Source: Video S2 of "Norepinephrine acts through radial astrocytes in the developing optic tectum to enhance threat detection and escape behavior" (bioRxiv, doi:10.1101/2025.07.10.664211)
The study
The authors image calcium in the optic tectum of living Xenopus laevis tadpoles, and record from tectal neurons, to test how norepinephrine (NE) affects radial astrocytes, neurons and visual processing.

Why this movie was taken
It is the resting-state recording, with no visual stimulus and no TTX, so neurons can still fire. Albino tadpoles (stage 46-48) express GCaMP6s (grey, brighter when calcium rises) from mRNA injected into the early embryo, so neurons and glia can both report. The animal is paralysed and embedded in agarose, with a small cut over the tectum to let drugs in. Two-photon, single optical section. Left panel: BASELINE; right panel: NE (100 µM), with imaging begun about 60 s after adding it. The two were recorded one after the other but play side by side. The printed clock runs from 1 to 150 s, about 1 s per frame. No scale bar; by the methods each panel should be about 224 µm wide. No structures are labelled.

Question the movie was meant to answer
How does spontaneous calcium activity in tectal neurons and in radial astrocytes compare between baseline and NE?

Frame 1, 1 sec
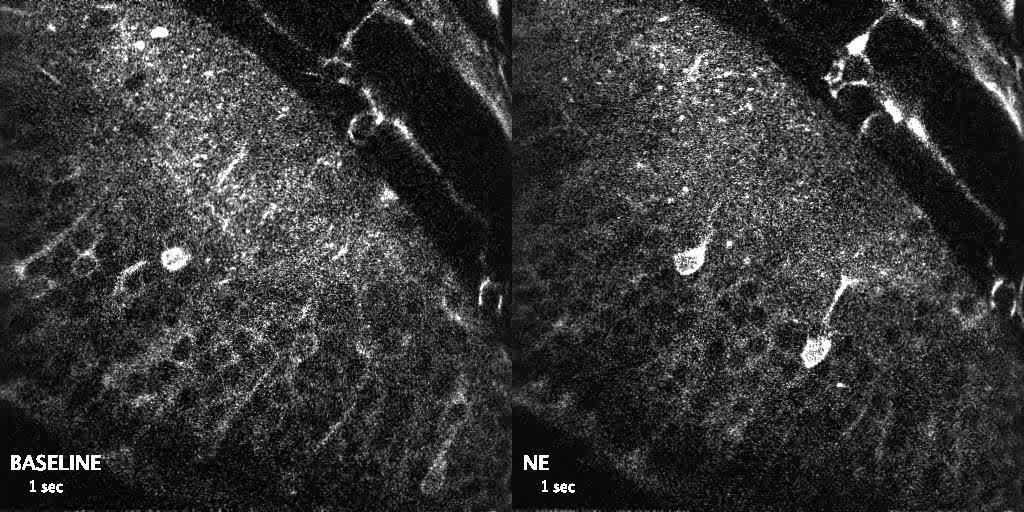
This is the optic tectum, the tadpole's main visual center. Tectal neurons pack their cell bodies into a deep layer and send dendrites out to the neuropil, where they meet retinal axons. Radial astrocytes span both layers: their cell bodies line the ventricle, and each sends a long process through the neurons, branching in the neuropil and reaching toward the pia. Here the neurons appear as dark-centered rings because GCaMP6s is largely kept out of the nucleus, the neuropil is the grainy band beneath the brain surface, and the dark corner opposite is probably ventricle.

In neurons, calcium enters mainly with spikes and synaptic input. In zebrafish radial astrocytes, NE acts on α1-adrenergic receptors, and calcium rises more slowly. The experiment asks how NE shifts activity in each cell type.

At baseline, neuropil signal is patchy, with short bright segments, and faint radial streaks cross the cell layer; these could be astrocyte processes or neuronal dendrites. About a minute into NE, the neuropil looks dimmer and more even, and no broad radial glial signal is evident. Two pear-shaped cells with a process toward the neuropil, probably neurons, are very bright; one seems to match the bright baseline cell. One frame cannot separate a calcium transient from steadily high calcium or strong GCaMP expression.

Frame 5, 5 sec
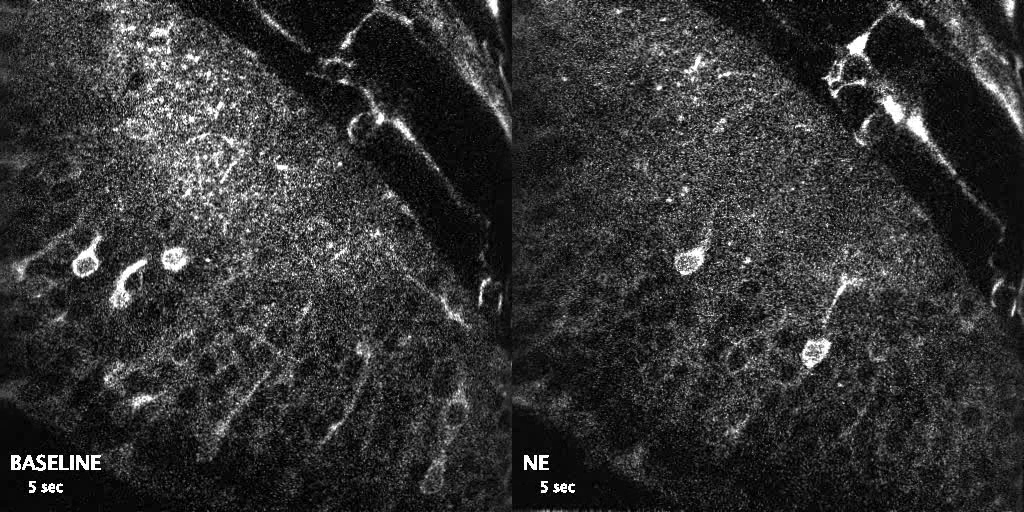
Without any visual stimulus, individual tectal neurons at baseline are firing in their own time. Within two to three seconds, two neighbours of the already bright cell light up, one as a ring with a short process toward the neuropil. In the other, the curved process is bright before the soma. That order fits synaptic input arriving on the dendrite, although thin processes also show calcium rises sooner than somata. Both stay bright to 5 s, probably from bursts of spikes plus GCaMP6s's slow decay. A process farther along the layer brightens and fades in the same interval, and neuropil activity becomes concentrated in one part of the band, so inputs are fluctuating locally.

Under NE, no comparable new neurons join. The two bright cells dim and their darker nuclei emerge, so at least part of their earlier brightness was a decaying calcium transient. The neuropil also dims slightly. No sustained, widespread radial astrocyte rise is visible yet.

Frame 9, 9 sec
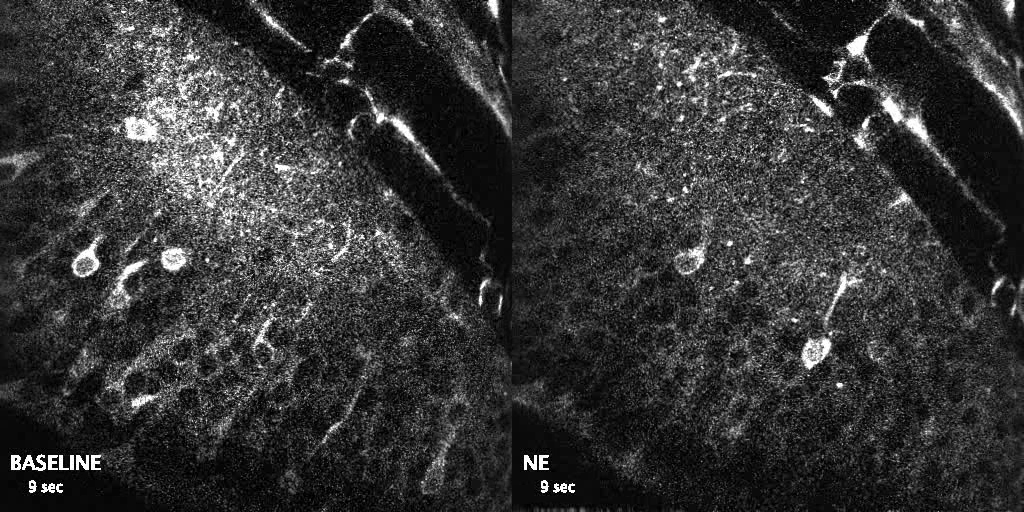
At baseline, tectal neurons keep activating one after another. A cell body at the neuropil's edge goes from a faint ring to very bright within about two seconds, then holds, which suggests a burst of spikes prolonged by GCaMP6s's slow decay. The nearby neuropil stays active, so it may share input with this cell. By 9 s another neuron deeper in the cell layer lights up along with its process toward the neuropil. The curved-process cell is slowly fading, as is a radial process farther along the layer, so activity is passing between cells.

Under NE, one of the two bright neurons keeps decaying while the other stays high, and no other soma becomes comparably bright. From about 8 s, puncta and short segments brighten in the superficial neuropil, with small patches at the pial edge. Astrocyte endfeet sit there, so this could be an early glial rise in distal processes, but axons, dendrites or a slight focus shift (the adjacent meninges also change) remain possible.

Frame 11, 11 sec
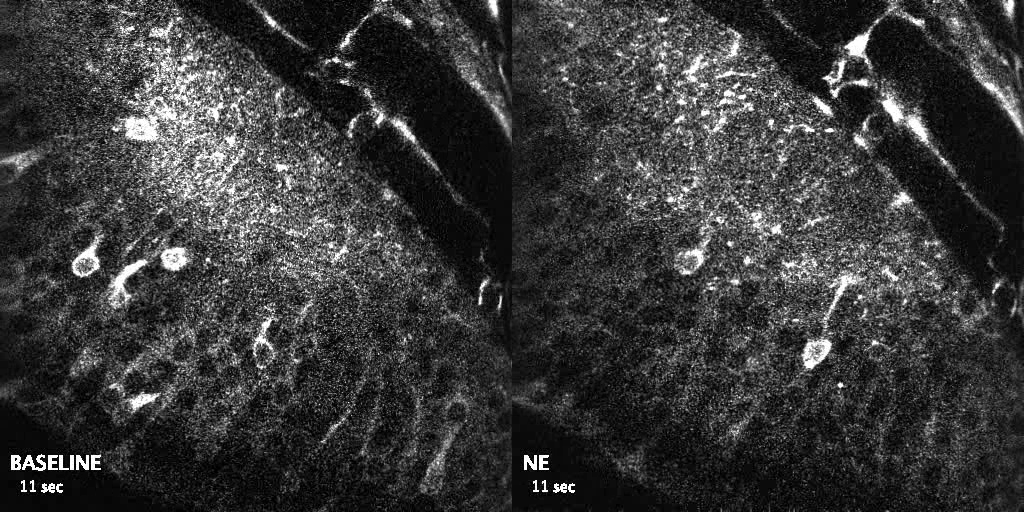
Under NE, a calcium rise is spreading through the neuropil while most cell bodies stay quiet. Puncta and short segments near the pia persist and multiply, and by 11 s similar spots appear across the band down to its border with the cell layer. The meninges and the brighter neuron barely change over these two seconds, which weakens the focus-shift explanation. The fading neuron regains a little signal at 11 s, so some neuronal input may accompany the rise. Still, a distributed build-up with no newly bright soma fits radial astrocyte branches, where NE could be releasing stored calcium through α1 receptors. Faint radial streaks in the cell layer are too weak to confirm this, and axons or dendrites remain possible.

At baseline, activity stays local and neuronal in character. The curved-process cell, which I described as fading, brightens again, suggesting another burst of input or spikes. A patch beside a deep cell near the ventricle also strengthens; neuron or astrocyte is unclear. The neuropil hotspot keeps strengthening through 11 s, so input to that part of the band is still growing.

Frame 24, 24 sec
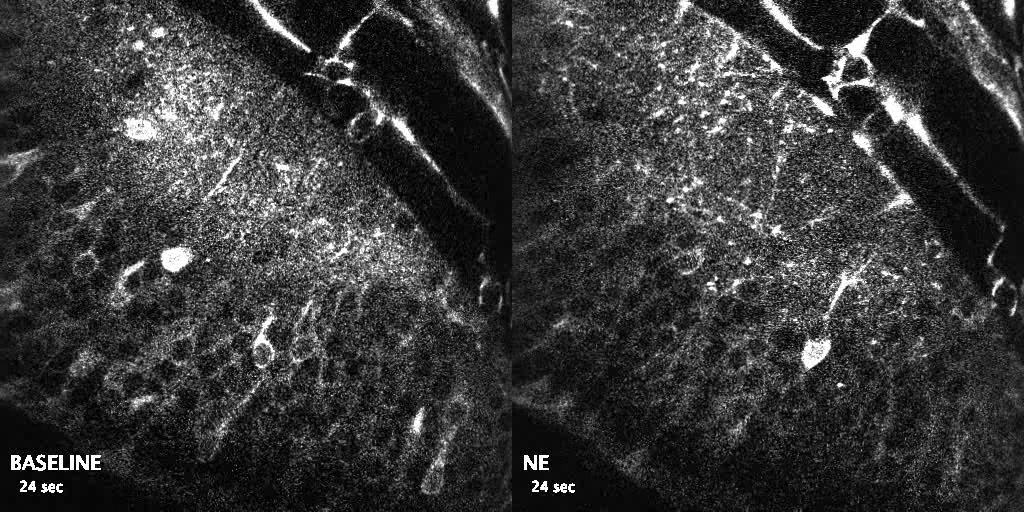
Under NE, the neuropil calcium rise is holding rather than passing as a brief burst. Puncta strengthen until about 15-17 s, including a patch around the bright neuron's dendrite that then subsides, while many other spots persist. By 22-24 s, thin beaded lines link some of them, one reaching toward the pia, as the grainy background softens. This persistence fits radial astrocyte branches with sustained calcium signaling, but axons or dendrites could look the same, and focus drift may contribute because meningeal outlines change too. No glial cell is yet traceable from soma to pia. One bright neuron, after its small rebound, fades to a faint ring with about a quarter of its starting signal; the other stays high.

At baseline, activity keeps changing hands among neurons. The ring-shaped cell with a process fades steeply after about 17 s, while the rounder cell fills in and stays bright, probably from continued firing. Another dims and recovers, and a process near the ventricle brightens by 24 s. The neuropil hotspot peaks near 20 s and then wanes, with activity extending along the band.

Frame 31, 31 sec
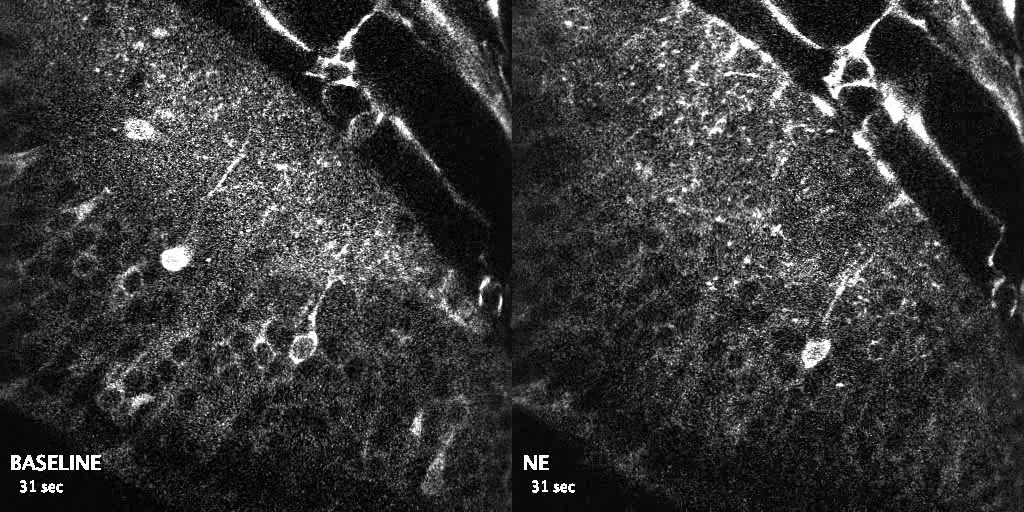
At baseline, tectal neurons keep taking turns, now with a handover between close neighbours. One ring-shaped neuron and its thick process fade by 29 s. The cell beside it, whose process was already faintly visible, then brightens at the soma by 30 s, and by 31 s its process is bright up to the neuropil. The rise within one or two seconds fits a spike burst, perhaps driven by shared input, but the sequence does not show that one cell excited the other. The curved-process cell settles back to a ring, and the neuropil glow weakens by 31 s, suggesting less collective input.

Under NE, no new soma lights up, and the remaining bright neuron dims enough to show its darker center. The deeper neuropil puncta thin around 26-27 s and are back by about 30 s, so the rise is holding while its parts fluctuate. The beaded line toward the pia breaks up within a couple of seconds, so activity within individual branches may be brief even though the overall rise lasts. Astrocyte identity remains probable, not proven.

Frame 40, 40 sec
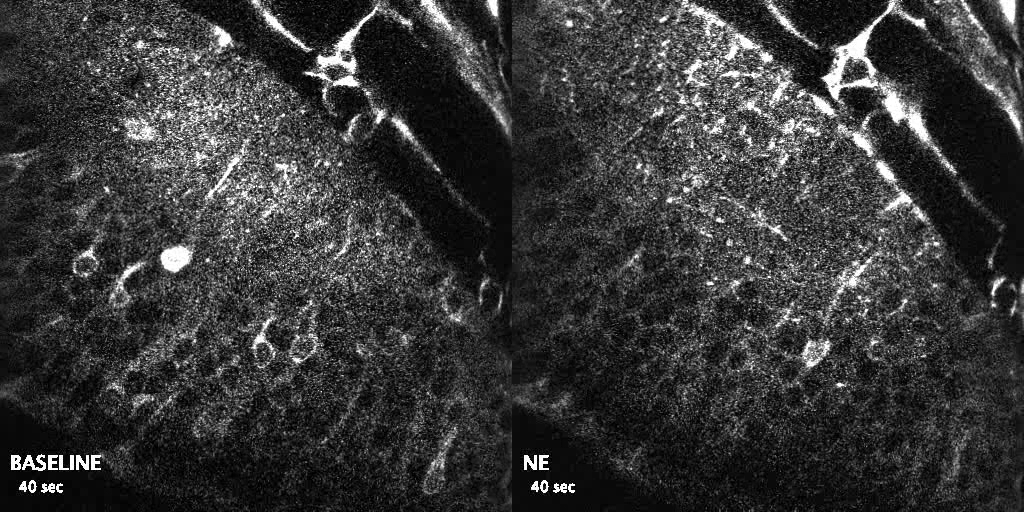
At baseline, tectal neurons keep trading activity, and the input moves with them. The neuron that took over from its neighbour holds its rise until about 35 s, then fades from soma and process. The neighbour, dim at 34-35 s, recovers by 37 s. The curved-process cell also reactivates, again with its process brighter than its soma, and a nearby ring-shaped cell joins it. The neuron at the neuropil's edge is only starting to dim and keeps most of its signal at 40 s, so it has probably gone on firing for half a minute. Neuropil signal weakens near the fading pair and strengthens farther along the band by 39-40 s, so different groups of inputs are probably active in turn.

Under NE, the distributed neuropil rise persists, with short segments thickening near the pia. The still-bright neuron's dendrite brightens around 35 s and its soma by 37 s before dimming, so neuronal firing is probably not abolished. One beaded line runs roughly parallel to the pia, as an axon or a lateral branch might. That makes a purely astrocytic reading less secure, and the radial streaks in the cell layer remain faint.

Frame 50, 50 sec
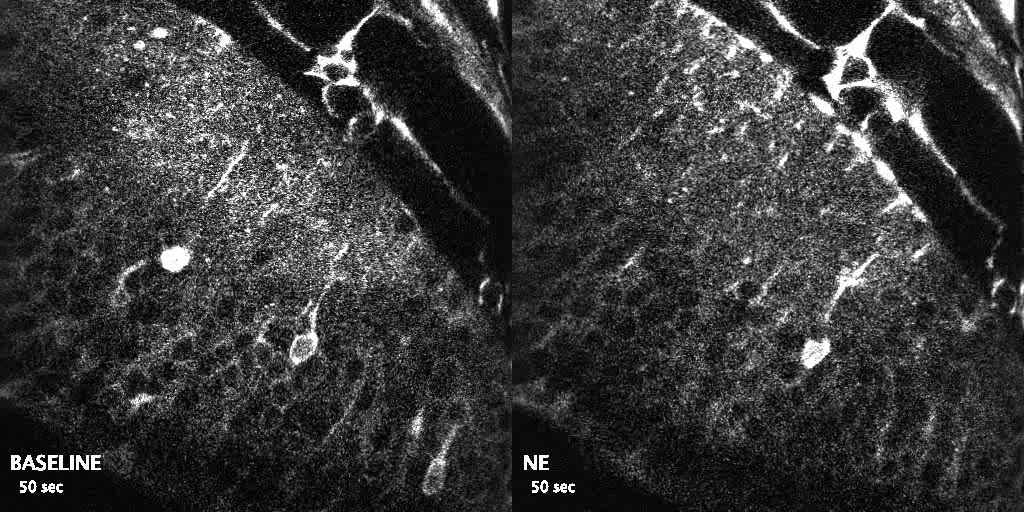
At baseline, two neighbouring tectal neurons respond very unequally. Both fade by 42 s. Then one recovers strongly: its soma rises from 47 s, and by 50 s calcium is high along the dendrite into the neuropil, probably from new synaptic drive and spikes. Its neighbour regains only a faint ring and process at 49-50 s. That mismatch argues against tight coupling, although weak shared input is possible. The curved-process cell peaks around 45-46 s and fades, and the neuron at the neuropil's edge falls to about half its peak by 50 s. Neuropil activity meanwhile shifts along the band toward the newly active dendrite, consistent with changing local input. Near the ventricle, a short radial process brightens by 50 s beside a persistently bright elongated cell; either could be glial.

Under NE, the beaded line parallel to the pia is gone by 42 s and deeper puncta thin out, while superficial segments and pial-edge patches persist, where astrocyte branches and endfeet would lie. The bright neuron's forked dendrite and soma brighten strongly by 48-50 s, confirming that this neuron remains active. Radial streaks near the ventricle are slightly clearer, but still not traceable to the pia.

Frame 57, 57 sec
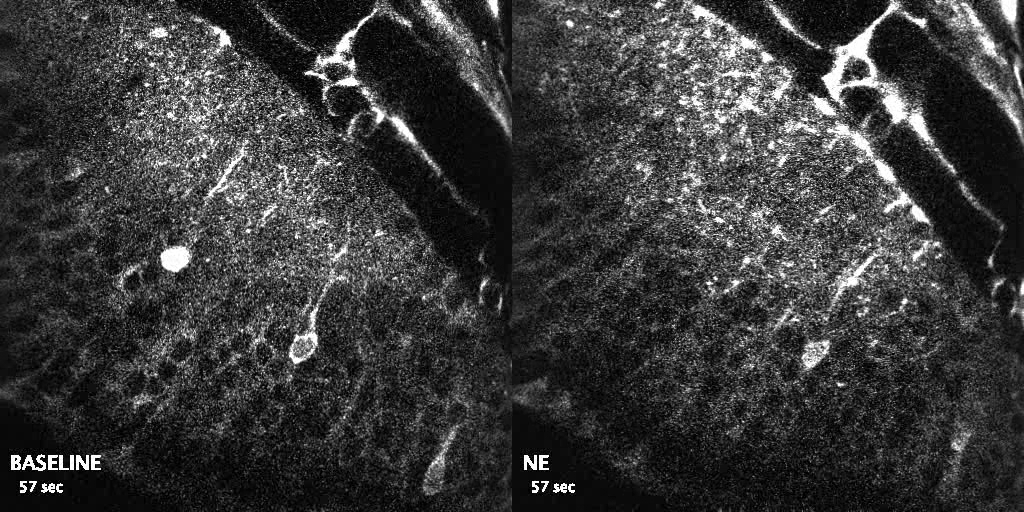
Under NE, a second neuropil calcium rise is building on the first. Segments near the pia thicken and multiply by 52-53 s, and from 55 to 57 s puncta return through the deeper band, down to the cell layer. Meanwhile the bright neuron's soma and dendrite dim, so that cell is not driving the rise. Renewed calcium release in radial astrocyte branches is a likely cause, though axonal or dendritic input remains possible, and slight tissue movement may add to it.

A radial process beside that neuron brightens around 52-53 s, with an aligned streak deeper in the cell layer, then fades; it could be glial, but the two may not be one cell. Near the ventricle, an elongated cell or process lights up at 55-56 s and weakens, while neighbouring radial streaks fade.

At baseline, activity ebbs in places: the neuropil glow softens, the edge neuron keeps fading, and the short process near the ventricle dims. The active neuron dips at 53-54 s but recovers by 55-57 s, so its drive continues. Another radial process brightens only around 52-53 s, so radial shape and brief signals alone cannot identify glia.

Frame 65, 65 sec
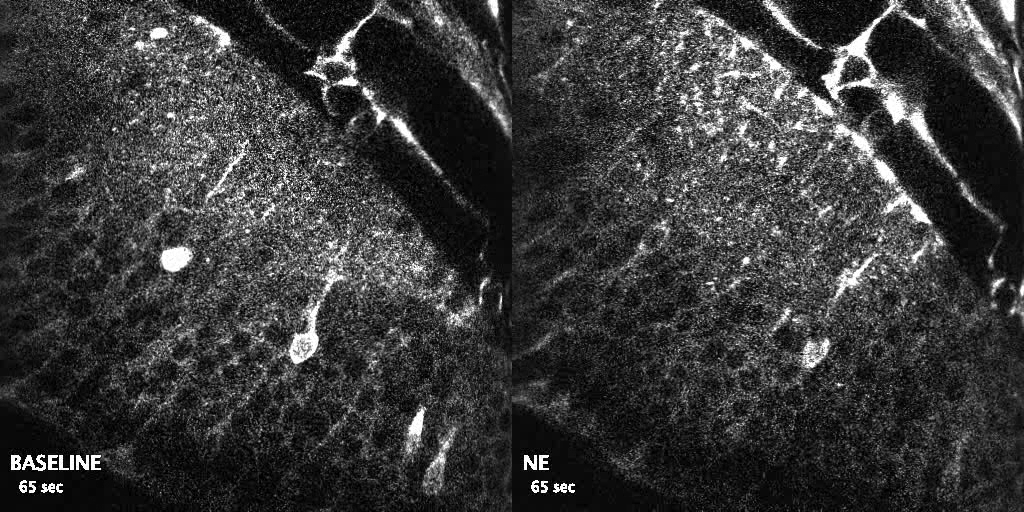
Under NE, the second neuropil calcium rise peaks and begins to recede, clearing first from the depths. Segments are dense across the band at 60-62 s. By 64-65 s the deeper puncta have thinned, while short branches near the pia stay bright, as would fit longer-lasting signaling in distal astrocyte branches. The bright neuron rises and dims on much the same schedule, so shared synaptic drive, or a small focus change, could contribute. Farther along the layer, a radial process at the neuropil border brightens by 60-62 s, and several faint parallel streaks cross the cell layer by 65 s. That arrangement suits radial astrocytes, but none can be followed from soma to pia.

At baseline, a slender cell near the ventricle, faint at 58 s, becomes very bright by 62 s and holds; its neighbour does not follow. It could be neuronal or glial. The active neuron's dendrite brightens at 62 s, and nearby neuropil strengthens through 65 s, suggesting renewed local input. The curved-process cell stays quiet.

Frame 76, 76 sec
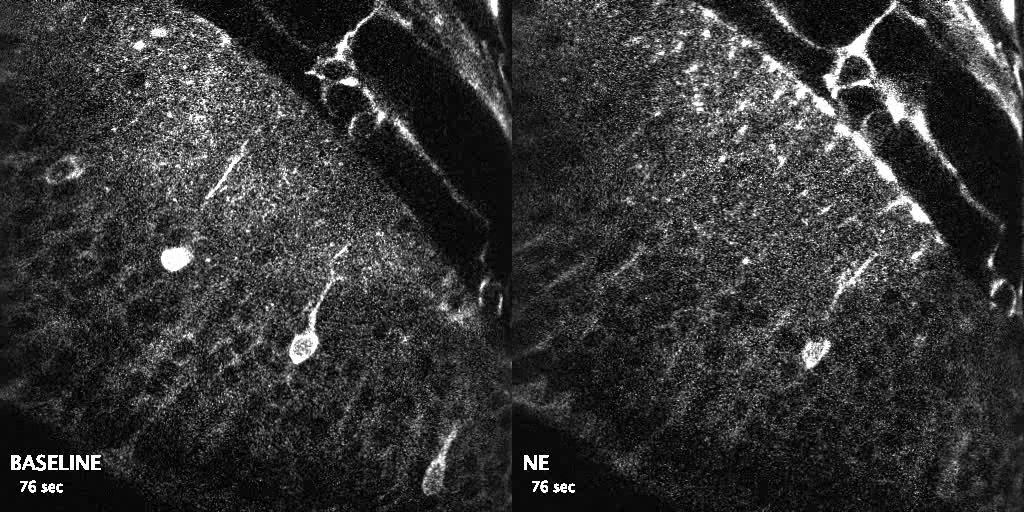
Under NE, the second neuropil calcium rise ends in two steps. Deeper segments hold through 67 s, including short radial lines at the cell-layer border until 69 s. By 72-76 s the depths are as sparse as before this rise and the superficial branches thin, while the pial edge stays bright. The bright neuron brightens briefly at 66-67 s, but then strengthens more at 71-74 s, as the neuropil is fading. That weakens shared drive as the explanation and leaves radial astrocyte branches the more likely source. What I called a radial process at the neuropil border shows a ring-like outline at 67-71 s, so it may be a neuron; in this tectum, radial glial somata normally line the ventricle (PMC5548361).

At baseline, the slender cell near the ventricle collapses between 67 and 71 s while its neighbour holds, as an individual transient ending would look. A ring-shaped neuron lights up by 69 s and persists. The active neuron dims at 69 s and recovers by 71 s; slight focus movement may contribute. Nearby neuropil weakens by 76 s as the opposite part of the band strengthens, so input is probably shifting again.

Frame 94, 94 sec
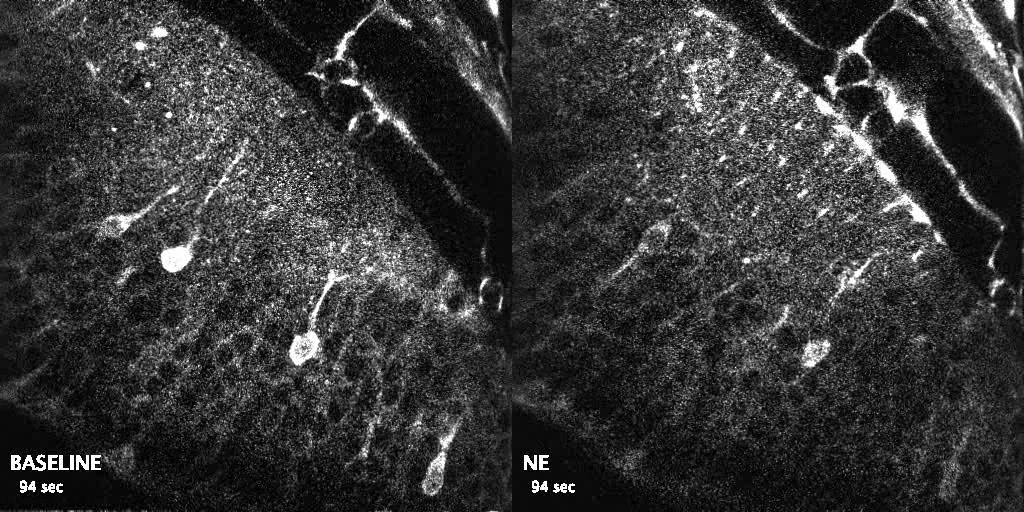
At baseline, tectal neurons keep firing in brief, individual episodes. A quiet cell near the neuropil border fills soma and dendrite with calcium between 89 and 91 s, probably from a spike burst, and is fading by 94 s while the very bright round cell beside it holds. The isolated radial segment above that round cell connects to its soma by 88 s, so it is probably its dendrite, not a glial process. A ring-shaped cell near the ventricle turns on from 82-83 s and is clearest at 88-92 s. The neuropil glow sinks toward 88 s, then returns; the active neuron's dendrite brightens again by 94 s.

Under NE, the broad rise does not come back: the deeper neuropil stays sparse. What lasts is the bright pial edge and a scatter of short segments, now mostly pointing along the pia-to-ventricle axis. During the first rise, many ran obliquely or parallel to the pia. Radial alignment and persistence fit astrocyte branches, although slow focus drift could also bring different processes into the plane. The bright neuron and its forked dendrite strengthen at 79-82 s, so neuronal drive continues. At 93-94 s the ring-shaped cell at the neuropil border lights up again, with a process toward the ventricle, more like a neuron's brief episode than a lasting glial rise.

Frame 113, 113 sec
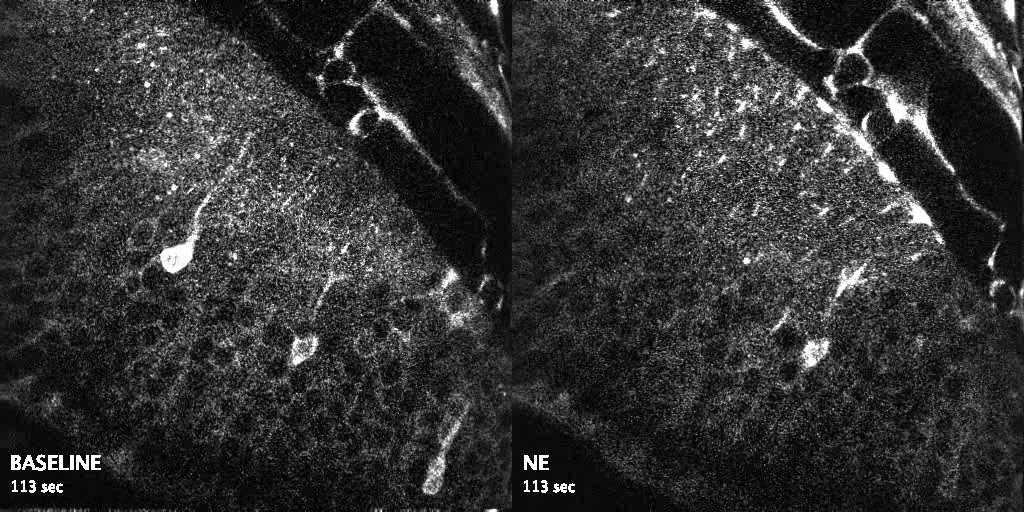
Under NE, calcium stays high in the superficial neuropil and along the pial edge, with a small pulse at about 103-105 s before the depths grow sparse again by 110-113 s. Persistent signal in many short, radially aligned segments fits distal radial astrocyte branches and endfeet, though no soma-to-pia cell is traceable. The border cell decays over several seconds and is gone by 99 s, as a single transient would; the bright neuron dips at 95-98 s and recovers by 100 s, and slight focus movement may contribute. Beside its forked dendrite, an oblong patch about 15 µm long, lying across the radial axis and faintly on since 80 s, peaks at 103 s and falls by 110 s. It sits where a dark-nucleus cell lies at baseline, so it is probably a neuronal soma within the neuropil.

At baseline, neuronal episodes end and begin. The neuron that fired near 91 s fades almost completely by 100 s. The active neuron holds until about 103 s, then its soma and dendrite dim, consistent with waning input. The ring-shaped cell that was active in the first seconds fires again at 105-107 s and fades by 113 s, while the round cell's distal dendrite fades at 107-110 s and recovers by 113 s.

